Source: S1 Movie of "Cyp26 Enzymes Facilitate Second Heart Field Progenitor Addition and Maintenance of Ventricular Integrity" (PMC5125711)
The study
Cyp26 enzymes promote the breakdown of retinoic acid. The authors deplete Cyp26a1 and Cyp26c1 in zebrafish embryos with morpholinos and examine how the ventricle and outflow tract develop after the first heart tube has formed.

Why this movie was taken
It is the control for a matching movie of a Cyp26-deficient heart. A live control Tg(myl7:EGFP) embryo, in which heart muscle cells (cardiomyocytes) carry EGFP, was mounted for a frontal view and filmed by confocal microscopy from about 40 to 52 hours post fertilization. Each frame is a 3D reconstruction of a z-stack. Colours show depth, not different markers: blue is 0 µm and pink/magenta 120 µm (bar at lower left). Stacks were taken every 15 or 30 min; which applies here is not stated. The caption says 12 hours, but the printed clock runs from 0:00 to 13:00, apparently hours. No label in the frames gives the genotype or names the chambers.

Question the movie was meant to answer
How do the shape of the heart and the positions of its cardiomyocytes change, if at all, over this period in a control embryo?

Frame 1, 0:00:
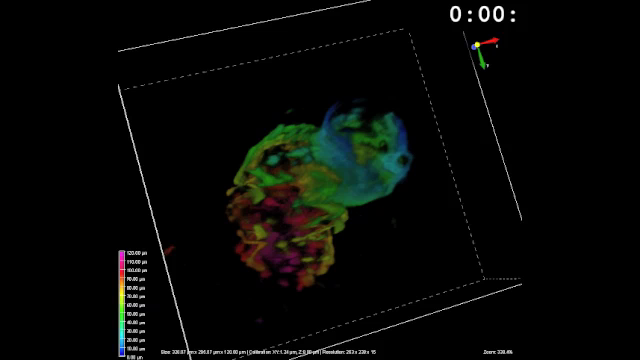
The embryonic zebrafish heart is already a working pump at this stage, with a thin myocardial wall around unlabelled cardiac jelly, endocardium and blood. Known work shows that blood enters the atrium, crosses the atrioventricular canal into the ventricle, and leaves through the outflow tract. Around these hours the tube loops, its chambers balloon, and late-differentiating progenitors finish adding myocardium at the arterial pole. Cyp26 enzymes limit retinoic acid, so this control shows how cardiomyocytes behave with that clearance intact, and whether they hold their place in the wall.

The myl7 reporter shows only differentiated cardiomyocytes, and they already form a looped, regionally expanded heart. A broad, smooth, shallow chamber, probably the atrium, overlaps a hollow, deeper region that continues into the deepest myocardium. That deeper part is probably ventricle, perhaps with outflow tract, though the chambers are unlabelled. An indentation between the shallow and deep parts may mark the canal.

The shallow wall looks like a continuous sheet, whereas the deep wall resolves into rounded, separate-looking patches. These may be compact ventricular cardiomyocytes bulging outward, but weak signal at depth, widely spaced optical planes and heartbeat could also break up a continuous wall, so the gaps do not establish that cells are detaching.

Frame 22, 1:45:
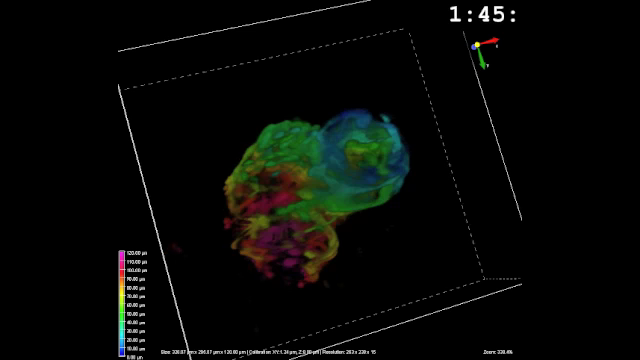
The heart keeps its looped, two-chambered layout over these first hours, with no net lengthening, ballooning or clear displacement of cardiomyocytes beyond the variation from one stack to the next. Looping and chamber growth are known to be slow here, so little change in under two hours is expected.

The myocardial wall of the presumed ventricle now looks more complete: next to the presumed atrium, cardiomyocytes form a closely packed, cobbled sheet where there was a large gap. That gap closed and reopened during the interval, and the opening into the presumed atrium also varied. Cells leaving and re-sealing the wall this often is unlikely. More probably each stack, built from widely spaced planes, catches the beating wall at different phases of contraction and filling.

This weakens any reading of the earlier gaps as cell separation. The deepest myocardium remains patchy, but its cells stay clustered at the same end of the heart, with no sustained outward movement.

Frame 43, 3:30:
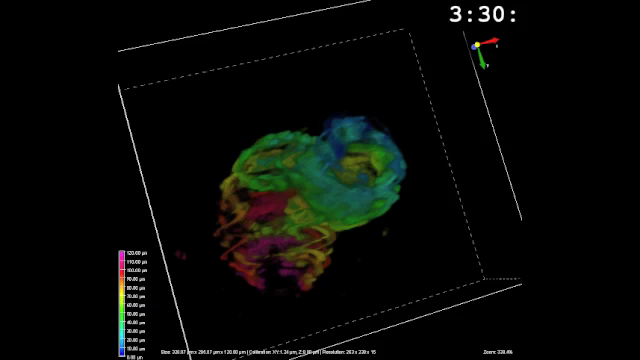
The control heart keeps its looped, two-chambered layout, but the presumed ventricle begins to extend outward. Its outer side, away from the presumed atrium, lies roughly 6–10 µm farther out, while a faint spot beyond that side has shifted a few micrometres the opposite way. Drift of the embryo therefore cannot explain this widening. Ballooning, in which cardiomyocytes of the outer curvature are known to enlarge in area, or a turn of the heart could. The atrium also shifts several micrometres toward the ventricle's deep end, but here the same spot moves similarly, so drift remains possible.

The cobbled ventricular sheet has opened again, exposing deeper wall, but such openings change from stack to stack without a trend. The zigzag edges of the deep wall also fit a beating heart sampled at different phases in successive planes, rather than cardiomyocytes sending out extensions.

No cardiomyocyte can be followed out of the wall. That fits known cell–cell junctions keeping myocardium cohesive under contraction, although the junctions are unlabelled and slow local rearrangement or cell addition could be hidden by the beating.

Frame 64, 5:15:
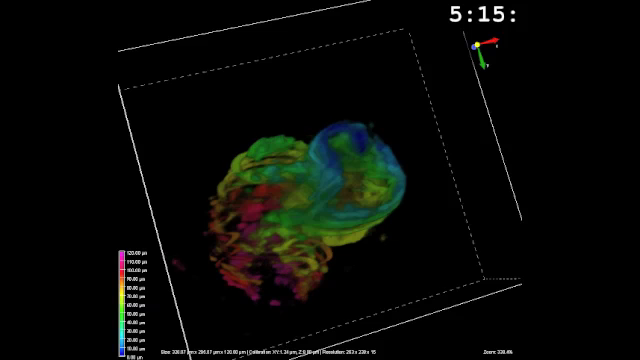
The two chambers now change position slowly within a myocardium that stays continuous. The presumed ventricle's outer side advances about another 8 µm, again more than the spot beyond it moves. This is a trend across many stacks, so a single fuller beat is an unlikely cause; early ballooning or a turn of the heart fits better. The presumed atrium's free edge advances about 13 µm toward the ventricle's deep end, but a spot just beyond that edge moves only about 5 µm, so the atrium is approaching it. The ventricle's deep end moves no more than the nearer spot and has not clearly lengthened.

The atrium's shallowest myocardium rises into a rounded lobe, whose rim looks like a ring by about 5:00 and an arch at 5:15. It may be muscle around the inflow, though no marker confirms that.

The atrium shows more of its deep wall through a wide opening that was smaller 15 minutes earlier. Contraction and filling during the scan explain so abrupt a change better than loss of atrial cardiomyocytes. The ventricle's curled strips probably arise similarly; none separates progressively from the wall.

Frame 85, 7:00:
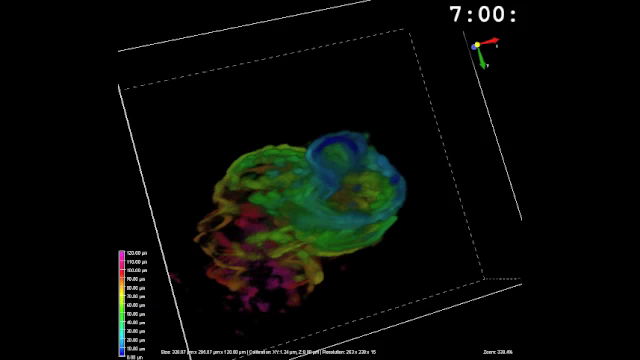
The control heart continues a slow change of form while its myocardium stays cohesive. The presumed ventricle's outer side moves out another 10 µm or so. Because it has advanced stack after stack, growth or a turn of the heart explains it better than momentary filling. The presumed atrium's free edge moves about 15 µm alongside the ventricle toward its deep end. The deep spot outside the heart shifts almost as far, but the spot beside the atrium moves only a few micrometres, so uniform drift is not enough. Unequal movement fits looping, which is known to be nearly complete by about 55 hours (PMC8354640), or tilting of the embryo.

The presumed atrium's near wall became more continuous over the first hour, then opened again, consistent with sampling a beating chamber. The shallow ring of myocardium recurs among arches and partial rings, so it is a lasting part of the heart, probably muscle around the inflow.

Part of the ventricular wall now has a smooth, unbroken rim, which argues for cohesion. The scattered patches at its deepest end probably reflect weak signal and motion; none can be traced leaving the wall.

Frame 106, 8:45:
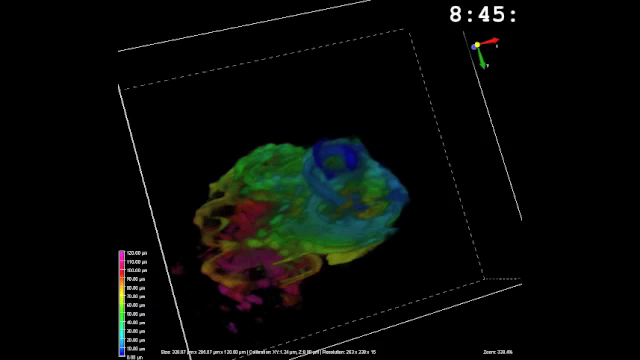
Outward movement of the presumed ventricle slows to a few micrometres, and the heart's projected outline comes close to its largest, about a fifth larger than at the start. That may include chamber growth, but turning and filling also change a projected outline. The atrium creeps on toward the ventricle's deep end while the deep spot beside the ventricle shifts back the other way, so simple drift does not carry it.

More of the shallowest myocardium becomes visible, and the presumed inflow ring recurs in stack after stack. In other work, a narrow ring of inflow cardiomyocytes marks the venous pole, and their number stays steady from 24 to 48 hours (PMC12863301). The ring is therefore more likely turning or rising into view than gaining cells.

A flap of ventricular wall stood off the margin beside the ring at 7:30 and was gone 15 minutes later, as expected of a beating wall rather than an extruding cell. At the deep end, broken strips now form a nearly continuous oval rim. A patch beyond it, barely visible at 7:00, becomes much clearer by 8:30 with little movement; it may have entered the imaged depth rather than left the heart.

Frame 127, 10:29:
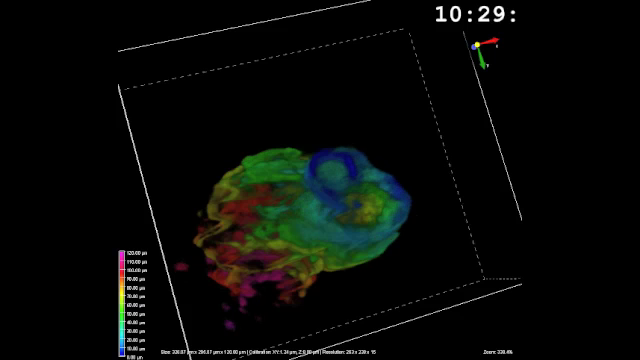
The presumed atrium continues to shift toward the ventricle's deep end, by roughly 10–12 µm, although the two patches beyond the heart stay almost still. The ventricle's outer side and deep end do not advance with it, so the heart's long axis turns in this view and the notch between the chambers remains shallow. This uneven motion fits late looping, or a tilt that displaces shallow tissue more than deep tissue. The projected outline stops enlarging, so there is no evidence of further ballooning.

The strongest evidence for beating is recurrence. At 9:00 and again at 9:45, the near ventricular wall formed similar nested ridges while the presumed inflow ring opened into an arch; both changed back between. Cardiomyocytes would hardly rearrange and return so precisely, so the stacks probably caught similar contraction phases. A lump of ventricular wall also rises beside the ring at 9:30, much like the flap at 7:30, and likewise does not persist.

The ring is now wider than at 8:45, so its narrowing was not a lasting trend. Around the deep end, the oval rim has broken and re-formed repeatedly and is now flattened and incomplete. No new patch can be traced from the wall.

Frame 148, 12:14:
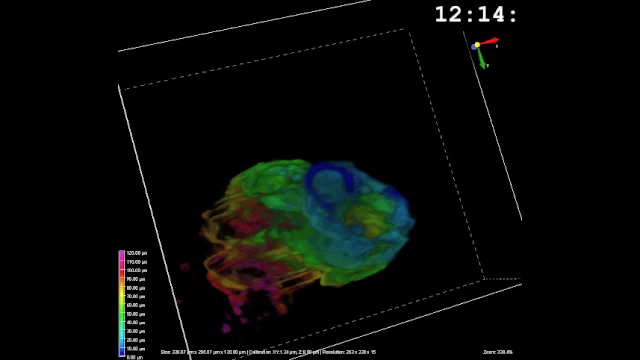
The shallow part of the control heart travels faster than before, while its deep part lags. The presumed inflow ring, the atrium and the near ventricular wall shift by roughly 12–18 µm in small, same-direction steps, continuing the atrium's slow approach to the level of the ventricle's deep end. The deep end moves less, and the two faint patches beyond it barely follow. The heart is therefore turning in this view rather than moving as one unit. A tilt of the embryo would displace shallow tissue more than deep tissue in just this way; late looping, which is known to reposition the chambers as they twist around the atrioventricular canal (PMC8354640), is also possible. The patches do not settle it, because they lie deep and could hardly reveal a tilt.

Neither chamber clearly grows. The near ventricular wall stayed ridged until 11:59, then looked more like a continuous cobbled sheet at 12:14, too abrupt for cells to refill gaps and more likely another beat phase. The stretched strips at the deep end probably also come from motion. No cardiomyocyte can be traced leaving the wall, which supports a cohesive myocardium, though small rearrangements could be missed.

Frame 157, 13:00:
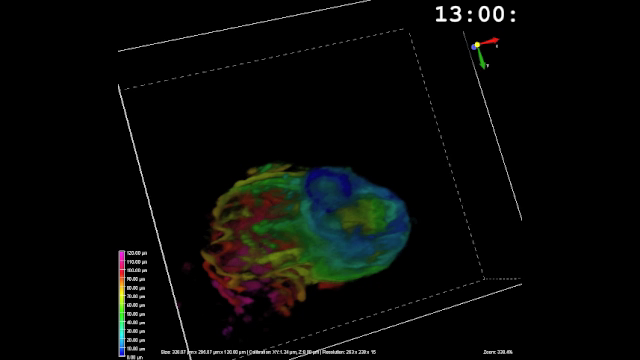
The control heart ends the movie still two-chambered and cohesive, but its chambers no longer lie as they did at the start. The presumed atrium has shifted about 65–75 µm in this view and now lies almost beside the ventricle. In these last 45 minutes the atrium moves only a few micrometres in the same direction, too little to tell whether the shift is ending.

The ring becomes a curved band, then an arch, then a ring again within 45 minutes, and the near ventricular wall splits into ridges and reopens. Below the presumed atrium, a piece of wall juts out at one depth at 12:30 and 12:45 and at a deeper one at 13:00, as expected if filling coincides with a different optical plane.

A strip now stands off the ventricle's margin near the ring, resembling the transient flap at 7:30 and the lump at 9:30, so it is probably displaced wall, though no later stack can confirm this. Across 13 hours no cardiomyocyte traceably leaves the myocardium. That gives a baseline of cohesion for the Cyp26-deficient heart, although beating could hide cell addition or small rearrangements.

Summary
The control heart keeps a continuous, looped myocardium around two presumed chambers while their arrangement slowly changes. Its differentiated cardiomyocytes, reported by myl7:EGFP, are known to be beating at this age; the movie does not resolve single beats, but walls that open and close between stacks fit a beating heart scanned at different phases.

Little changes up to 1:45. From about 2:00 to 7:00 the presumed ventricle's outer side moves out by some 25–30 µm, while a spot beyond it does not follow. The presumed atrium travels about 65–75 µm alongside the ventricle over the movie, most steadily after 3:30, and ends almost beside it. A shallow ring, probably the inflow, is recognisable from about 5:00. The projected outline grows by about a fifth until 8:30, then shrinks to about a tenth above its starting size.

The deep end and outside spots move much less than the atrium, so uniform drift cannot explain the change. Late looping with ballooning could; a progressive tilt could produce much of it. No cardiomyocyte traceably leaves the wall.

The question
The movie answers this partly. The heart changes shape in this view: its long axis turns by nearly 30°, the notch between the chambers becomes shallower, and the chambers come to lie almost side by side. Its length-to-width ratio hardly changes. Looping and ballooning are known to finish around 55 hours (PMC8354640), so the timing fits, but tilt is not excluded and filling alters the outlines.

Cardiomyocytes move with their chambers and remain in a generally cohesive myocardium. Pieces of wall standing off the ventricle at 7:30 and 9:30 did not persist, and the strip at 13:00 has no later stack to test it. In the matching Cyp26-deficient movie, by contrast, rounded bodies stand out on the near ventricular wall and small bodies recur off it, although that heart is shown from another angle. Without nuclear labels or cell tracks, the control cannot exclude small rearrangements, added cells or an occasional departure.

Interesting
1. The atrium approaches the level of the ventricle's deep end between 3:30 and 13:00. This could be late looping that brings the chambers side by side. I am confident of the apparent movement but not its cause. Heartbeat-gated light-sheet imaging with fixed landmarks, such as the pharynx or body axis, would separate looping from tilt.

2. A shallow myocardial ring appears by about 5:00, and more of it shows later. In other work a narrow ring of inflow cardiomyocytes marks the venous pole, and their number stays steady from 24 to 48 hours (PMC12863301), so the ring is probably turning or rising into view. Its persistence is fairly certain, its identity moderately so. Isl1 or Hcn4 staining and calcium imaging would test whether beats start there.

3. Small patches lie beyond the heart. One beyond the deep end is barely visible at 7:00 and much clearer by 8:30, almost in place, as if it had entered the imaged depth. The patches could be faintly connected outflow myocardium, isolated cardiomyocytes or autofluorescence, and early and late ones may not be the same. I am unsure. Nuclear and membrane reporters, non-transgenic siblings and photoconversion would distinguish these, which matters when scoring displaced cells in Cyp26-deficient hearts.

